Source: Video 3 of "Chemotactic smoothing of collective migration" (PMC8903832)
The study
The authors 3D-print dense populations of E. coli with a chosen wavy shape inside a transparent porous medium of jammed hydrogel particles. The cells can swim only through the pores between particles. The medium is soaked in a rich liquid with L-serine as main nutrient and chemoattractant. They vary the wavelength of the shape and the mean pore size, and film the populations over time.

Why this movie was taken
It is one of three experimental movies, here with undulation wavelength 0.8 mm and mean pore size 2.2 µm (the largest pores used). Cells (strain W3110) express GFP constitutively throughout the cytoplasm (green). GFP needs oxygen to fold properly, so brightness does not report cell number alone. Single panel: maximum intensity projection of confocal stacks, seen from below (xy plane); the methods say log intensity is displayed. About one cell per pixel in the original projections. Imaged at about 30 °C. Printed clock runs from 0 to 29 min. Scale bar 500 µm.

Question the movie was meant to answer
How do the position and shape of the population's outer edge change over time in this medium, if at all?

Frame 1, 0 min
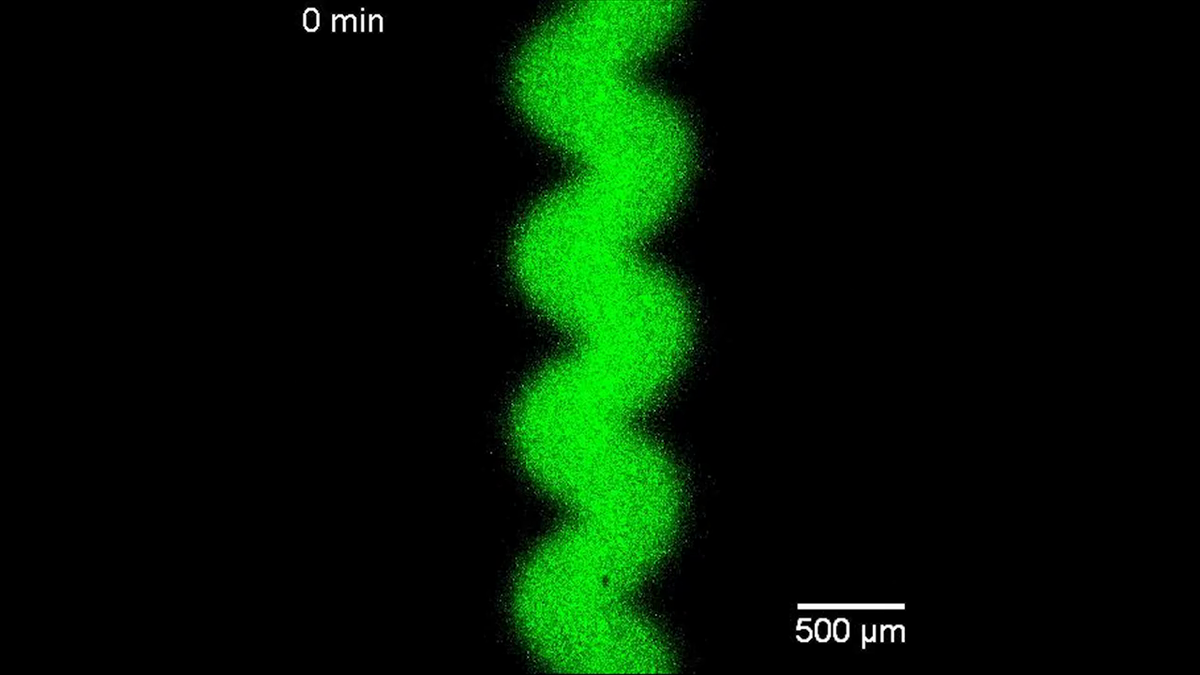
The population's edge is resolved almost cell by cell in the original projections, and together the *E. coli* cells form a printed wavy cylinder, densely packed in the pores between hydrogel grains. In such media, earlier work shows that flagellated cells hop along open pore paths, get trapped, and reorient until they escape, with longer hops in larger pores (PMC6502825); 2.2 µm pores should leave relatively long hops. Cells take up L-serine and also sense it through the Tsr receptor, whose signalling to the flagellar motors biases motion up the gradient. A dense population can therefore deplete serine locally and create the gradient that draws its own edge outward. The experiment asks whether outward-bulging crests and recessed troughs advance equally, preserving the waves, or at different speeds, amplifying or erasing them.

At 0 min the population still carries its printed shape: crests repeat about every 0.8 mm on both flanks, with troughs set back roughly 0.20-0.25 mm. GFP is bright throughout, so the interior cells hold mature fluorophore, probably formed before oxygen became limiting. The edge is already grainy, with isolated cells up to about 100 µm outside; these may be early escapees or cells scattered during printing. No concentrated band of cells lines the edge, so there is no sign yet of an organised chemotactic front.

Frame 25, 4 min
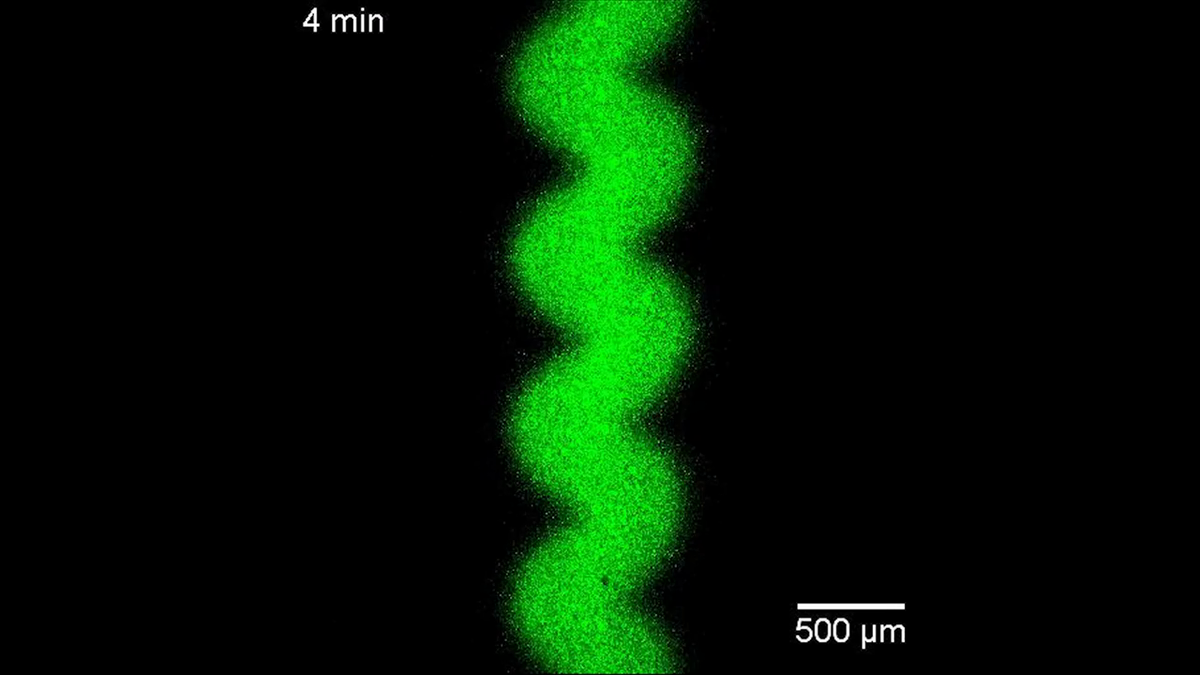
The population has not yet begun a collective advance: over four minutes the crests on both flanks hold their positions, the faint edge in the troughs creeps out by only about 10-20 µm, and the 0.8 mm wave is almost as deep as before. This fits what is known of hopping and trapping in packed media, where cells repeatedly stall in the pores, so undirected wandering should carry them only some tens of micrometres in this time. Scattered cells just outside the edge become roughly twice as numerous and appear in different places from minute to minute, so they are motile individuals moving through the pores rather than only cells stranded by printing.

Interior cells look slightly dimmer and grainier by 4 min, by a few percent of displayed brightness; early oxygen depletion, bleaching or thinning of cells could each explain this. Serine is probably already being drawn down inside, but no dense band of cells lines the edge, so a collective chemotactic response is not yet visible.

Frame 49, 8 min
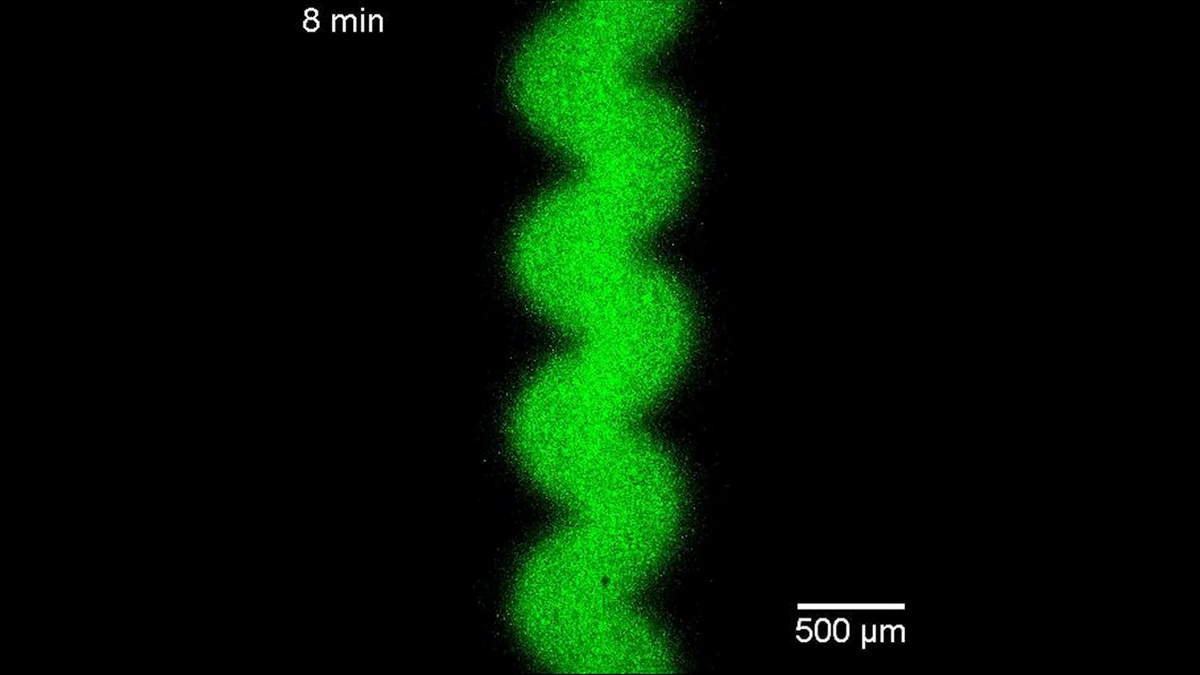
The population is still in its lag before collective spreading, although its edge is loosening. From 4 to 8 min the crests advance by no more than about 10 µm, while the faint edge in the troughs creeps out by another 10-20 µm, so the wave has lost only a few percent of its depth. Scattered cells just outside the edge keep growing in number and changing place, as expected of cells hopping out one by one, with no dense stream among them. At this density the interior has probably consumed much of its serine, leaving a steep gradient at the rim, but any Tsr-guided bias in hopping has not yet moved enough cells to form a dense leading band.

The slow dimming continues at a similar pace in crests and spine; the crests were already the fainter of the two when printed. Such even dimming fits bleaching, but oxygen loss stays open: anoxia mainly blocks maturation of new GFP, yet illuminated mature GFP can also change its emission in low oxygen (PMC7405548), and the authors' own simulations include signal loss in oxygen-depleted cells. Brightness alone cannot separate these from cells thinning out.

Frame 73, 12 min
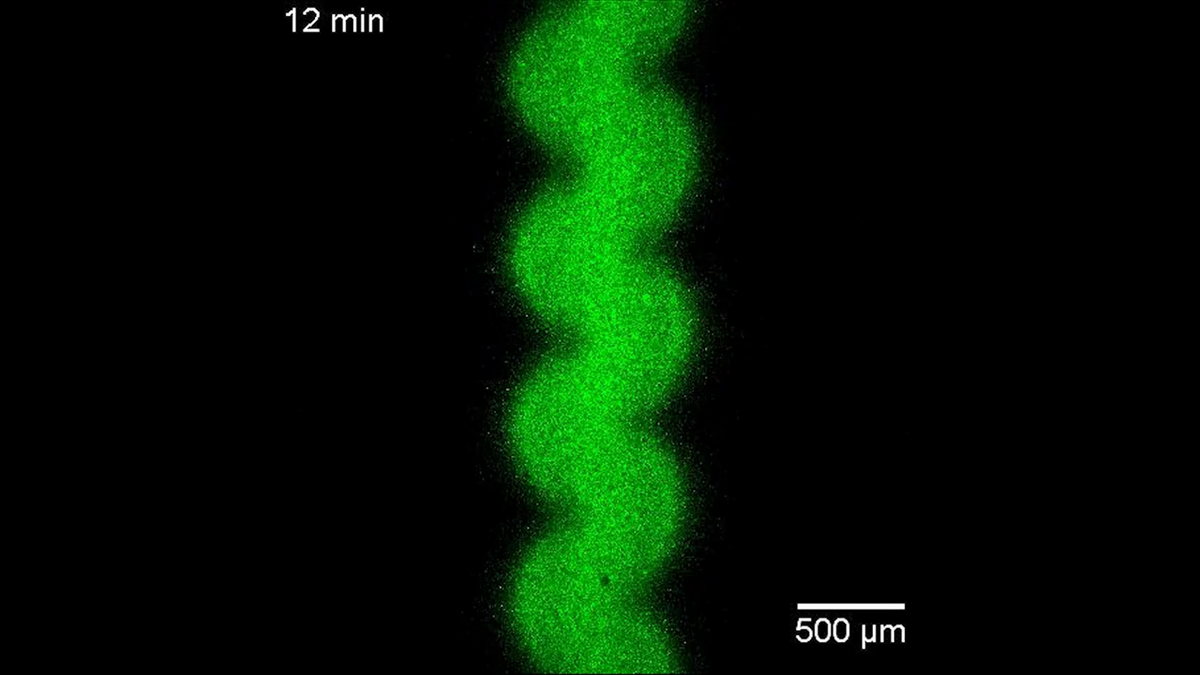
The population shows the first clear sign that its recesses are filling. From 8 to 12 min a thin haze of cells reaches about 40-50 µm further into the troughs on both flanks, while the crests move only 10-20 µm. The wave is still as deep in its dense part, and log display exaggerates these few cells, so for now only the sparse edge is smoothing.

Two causes are plausible. Cells hopping out of a trough's facing walls converge in the same gap, so even undirected motion would fill it first. Serine sensing may also differ with shape: crest cells, more exposed to fresh medium, probably meet higher serine, where Tsr responds more weakly.

GFP signal has dropped further, by a similar step in the crests and along the spine. On a log scale that means a similar fractional loss everywhere, which bleaching or a general oxygen shortage could produce, so it does not by itself show cells thinning in the crests. The outermost crest margins go the other way and brighten slightly as the cells behind them fade, so cells are probably beginning to gather there, possibly as an incipient chemotactic band, but it is not yet distinct.

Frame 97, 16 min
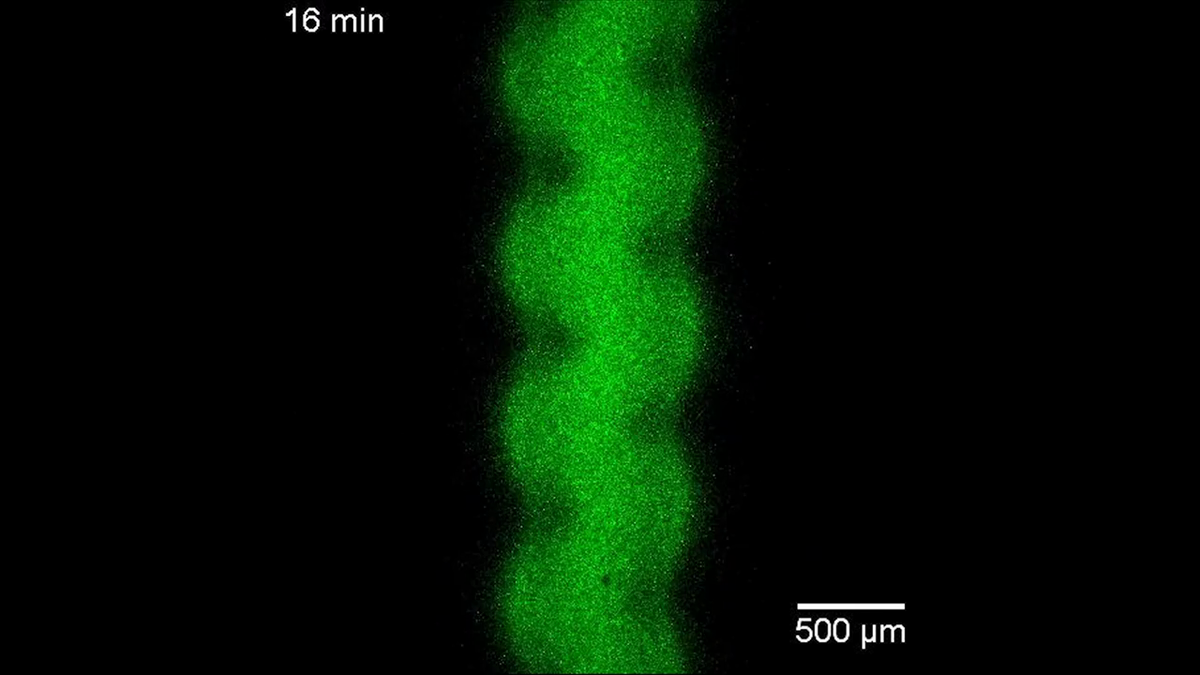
The population is now clearly spreading, with the recesses moving faster than the bulges, so the tentative smoothing seen at 12 min was real. Cells have extended the faint outer edge of the troughs by roughly 95 µm on both flanks since 12 min, against about 30–50 µm at the crests, so this edge keeps only a little over half of the printed wave. The trough haze thickens minute by minute. The dense wave still shows behind this new, flatter edge.

Undirected hopping should carry cells only some tens of micrometres in four minutes, so the trough advance favours Tsr-guided migration up a serine gradient the cells have made themselves. Crest cells probably meet higher serine, where Tsr is nearer saturation and biases hopping less. Convergence from facing crest walls may still add to the filling.

Some troughs look dimmer at their base than toward their mouth, hinting that cells are gathering at an outward-moving front. The crests show the same redistribution: their margins brightened until about 14-15 min while the cells behind them faded, so that margin and interior are now almost equally bright. The crest interiors now dim about twice as fast as the spine. Even bleaching would not do this, and oxygen should run short in the spine first, so cells are probably leaving the crest interiors for the rim.

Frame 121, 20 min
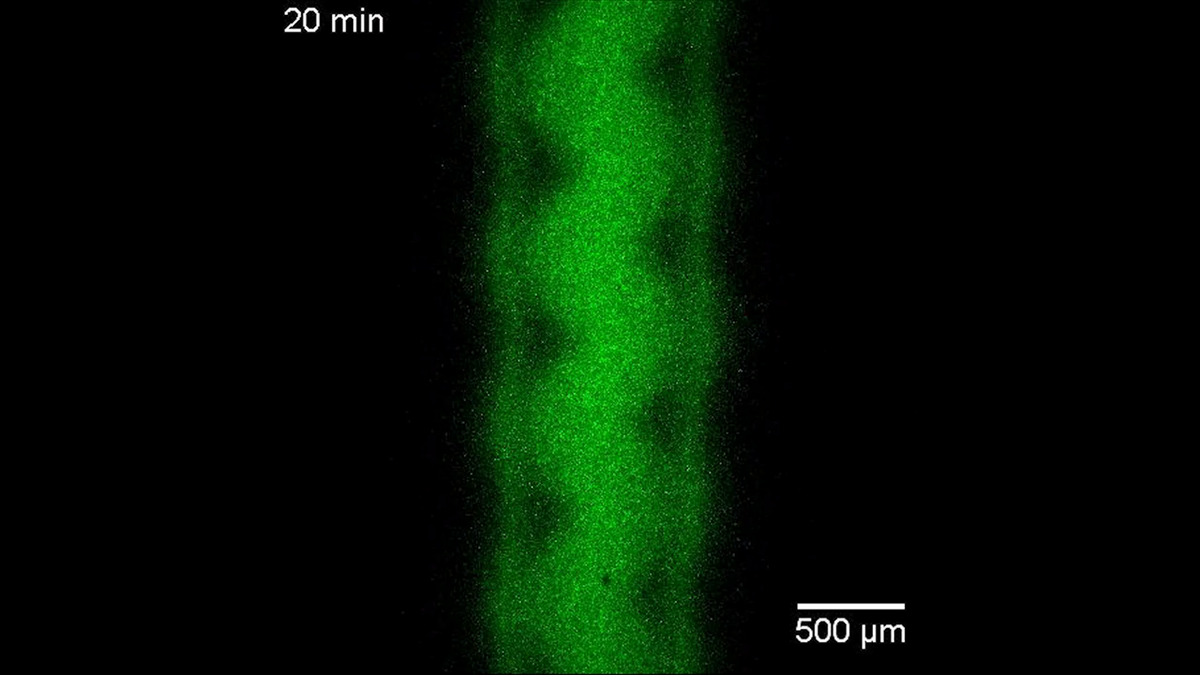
The population has organised a nearly straight outward-moving front, so collective spreading has largely erased the wave at its leading edge. From 16 to 20 min, cells in the troughs carry the visible edge out by roughly 120-140 µm and those at the crests by about 60–70 µm. A shallow undulation of about 60 µm remains, similar on both flanks.

A faint band of cells now runs along both flanks, closing off cell-poor pockets at the old trough bases. This strengthens the case for chemotaxis: undirected spreading should leave density falling steadily outward, whereas Tsr-guided cells following their own serine gradient gather at the front and leave few behind. Sideways entry from the crests could also help bridge the troughs. The crests advance faster than before, but still trail the troughs, as expected if higher serine weakens their response.

The spine dims slowly but stays the brightest part, and keeps its wave. Cells there are probably in serine-depleted medium, with little gradient to follow, so they keep a memory of the printed shape. The crests fade between spine and band, consistent with cells leaving for the front.

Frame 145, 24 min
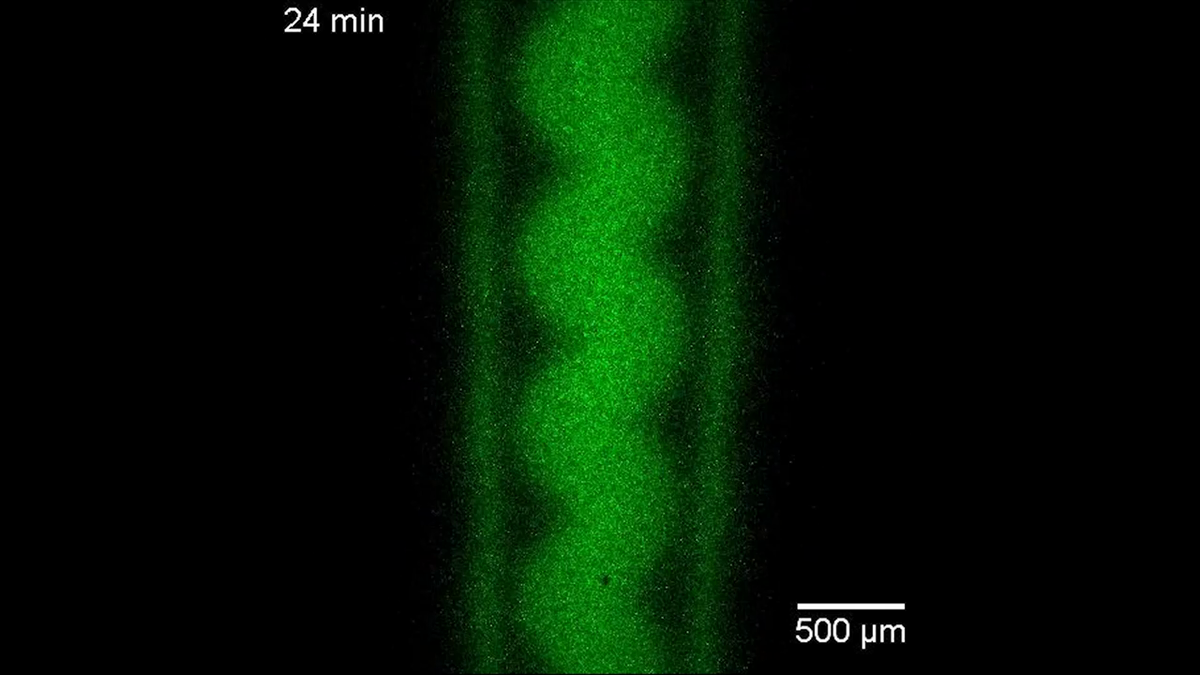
The front has separated from the parent population and now travels as a coherent chemotactic band. Between 20 and 24 min the band moves outward on both flanks by roughly 90-125 µm. The cell-poor pockets in the troughs deepen and link up past the crests, leaving a thin gap along most of each flank. This supports the earlier reading that crest cells were leaving for the front: undirected spreading would not readily create such a depleted zone.

The band is now almost straight, with about 30 µm of the 0.8 mm wave left at its outer edge, half of that at 20 min. Troughs still outrun crests, but by only about 25 µm over the four minutes instead of some 65 µm in the four before, as expected if cells along a flattening front meet increasingly similar serine levels and so bias their hopping similarly. Smoothing thus appears to limit itself. On a larger scale the two bands are not quite parallel: one end of the population has spread farther than the other.

The core keeps its wavy outline, but its crests now end short of where cells stood at 20 min, because their outer cells have gone with the band. Cells left in the core probably lack a usable serine gradient behind the band, and low oxygen may also reduce their motility, though GFP cannot test either.

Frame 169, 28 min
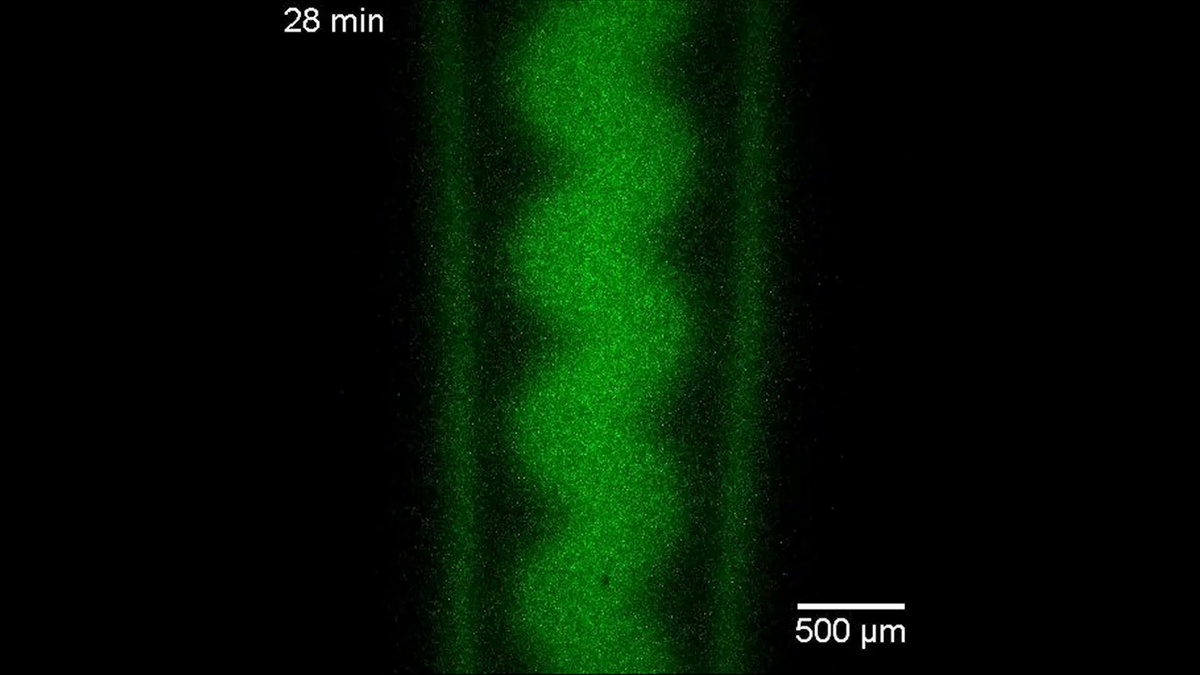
The chemotactic front has settled into steady travel, having lost its printed wave. From 24 to 28 min the band on each flank moves out by about 120 µm, or roughly 30 µm/min, similar to the previous interval, and no 0.8 mm undulation returns. Continued serine uptake probably keeps renewing the gradient that Tsr follows. The two bands still diverge toward one end, by about 120 µm over the 1.6 mm in view, and this spread is not shrinking: a nearly straight front has little curvature to make one part outrun another.

The cell-poor gap widens along both flanks but retains scattered cells, perhaps stragglers trapped in pores. The band dims, plausibly because cells drop out or spread around a growing cylinder, though bleaching could contribute.

The core is not quite static: its edges blur outward by roughly 10-30 µm, in troughs as well as crests, while its spine dims, consistent with undirected hopping. Yet it keeps its wave, so the guided front, rather than general cell wandering, did the smoothing.

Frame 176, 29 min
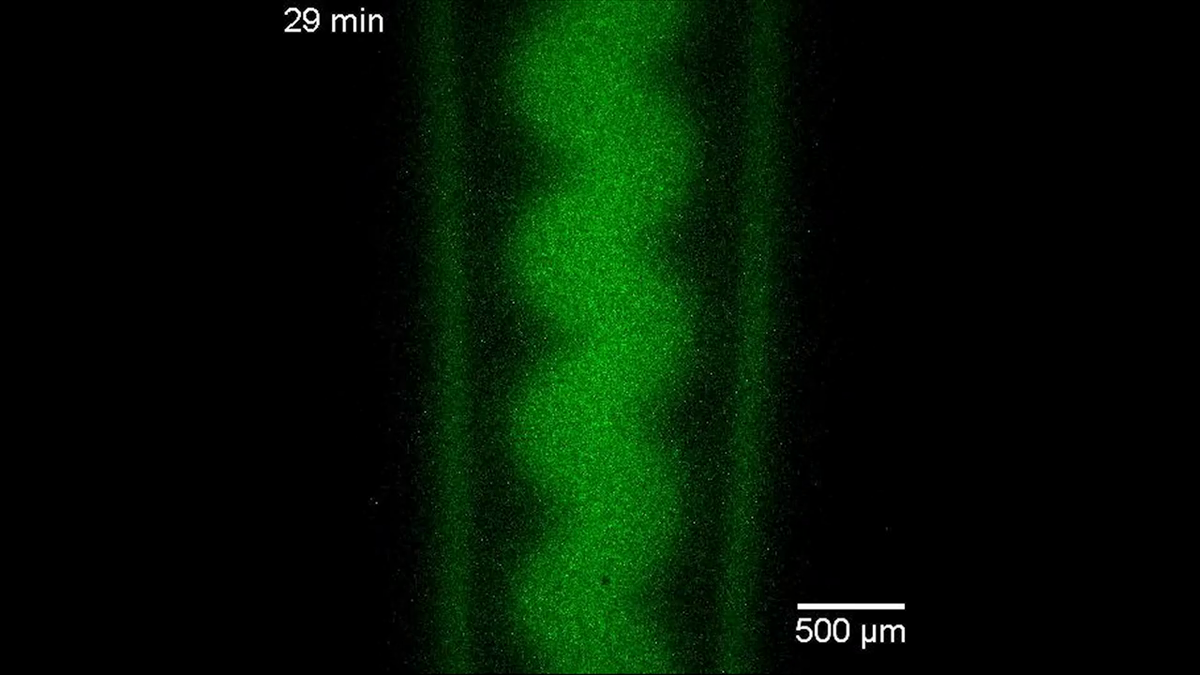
The chemotactic front keeps travelling as a nearly straight band. In the last minute each flank's band moves outward by roughly 30-40 µm, close to the earlier pace. No 0.8 mm undulation returns, and the slight overall tilt stays. The band lies about 300 µm beyond the core's crests, across a gap that still holds scattered cells, while the core's wavy outline does not visibly change.

For the edge, the answer is that cells first paused, then troughs caught up with crests, and the flattened front moved on. This outcome limits the possible mechanisms. Crests facing fresh medium probably had the steeper serine gradient, which alone would make them outrun the troughs and amplify the wave. That they lagged suggests that weaker sensing outweighed it, with Tsr nearer saturation in higher serine. The movie does not measure serine, so this remains an inference, and cells converging into the troughs may also have contributed.

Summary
*E. coli* in a packed medium can move only by hopping through pores, but a dense population consumes serine and so can create a gradient that guides its cells outward. From 0 to 8 min the population kept its printed 0.8 mm wave: crests held their place and only a sparse edge in the troughs crept out, by 20-35 µm. This haze had gained another 40-50 µm by 12 min. By 16 min troughs were clearly outrunning crests, and by 20 min cells had gathered into a nearly straight band on each flank. By 24 min the bands had separated from the parent population, and they travelled on at about 30 µm/min until 29 min. The wavy core stayed behind.

Concentrated bands with cell-poor gaps behind them argue for chemotaxis over undirected spreading. Smoothing probably arose because crest cells met higher serine, where Tsr responds less, while trough cells responded more strongly. The movie measures neither serine nor receptor activity, and cells converging from facing crest walls may also have helped. The authors' simulation of this case likewise sends out bands that flatten and leaves a wavy core; another, at slightly smaller pores and very low nutrient, forms no front and keeps its wave. Both agree with the reading but are models, not tests of it.

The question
The movie clearly answers how the outer edge changes: it barely moves at first, smooths, then advances as a nearly flat front. At 0 and 8 min the crests stand about 200-250 µm beyond the troughs. At 16 min the troughs are visibly filling and a little over half of that depth remains at the outer edge; at 20 min about 60 µm remains, at 24 min about 30 µm, and at 29 min hardly any. By 29 min the bands' centres lie roughly 260 µm beyond the printed crests but about 500 µm beyond the printed troughs, so trough cells, or cells entering there, covered the lost ground. The cause is answered only partly, and one wavelength and pore size cannot show how smoothing depends on either. In the sister movie with 1.7 µm pores the same wavelength is still plain after 210 min, so tighter pores probably slow the process, but that cylinder also started much thinner.

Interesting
1. The front lost the 0.8 mm wave while a broad taper grew: separation of the two flanks differed by about 20 µm over 1.6 mm at the start and by about 120 µm between the bands at the end. One end therefore spread faster, and smoothing did not correct it. I am confident of the taper, unsure of its cause; uneven packing, cell density or temperature along the print are candidates. Printing longer wavelengths and repeating with the chamber turned round would test it.

2. The core's crests gave up their outer cells to the band between about 16 and 22 min, leaving a crest edge some tens of micrometres inside the printed one at fixed brightness, though general dimming explains part of that. Afterwards the crests stopped fading while the spine went on dimming, and the core's edge crept out by 10-30 µm. Remaining cells may have spread from spine to margin by hopping, perhaps following a second attractant, or oxygen may have returned to the margin. I am moderately sure of the change, unsure of the cause. Photoconverting core cells, an oxygen-independent label and comparing serine-only medium would help.

3. Both flanks started slowly and together. Trough edges moved about 4 µm/min until 8 min, 12 by 12 min, 24 by 16 min and then about 30, so the start was a ramp rather than a switch. The lag could be the time needed to build a gradient, or recovery of motility after printing. The lag is clear, its cause unknown. Varying serine and cell density, tracking single cells, and printing *tsr* mutants could separate these.

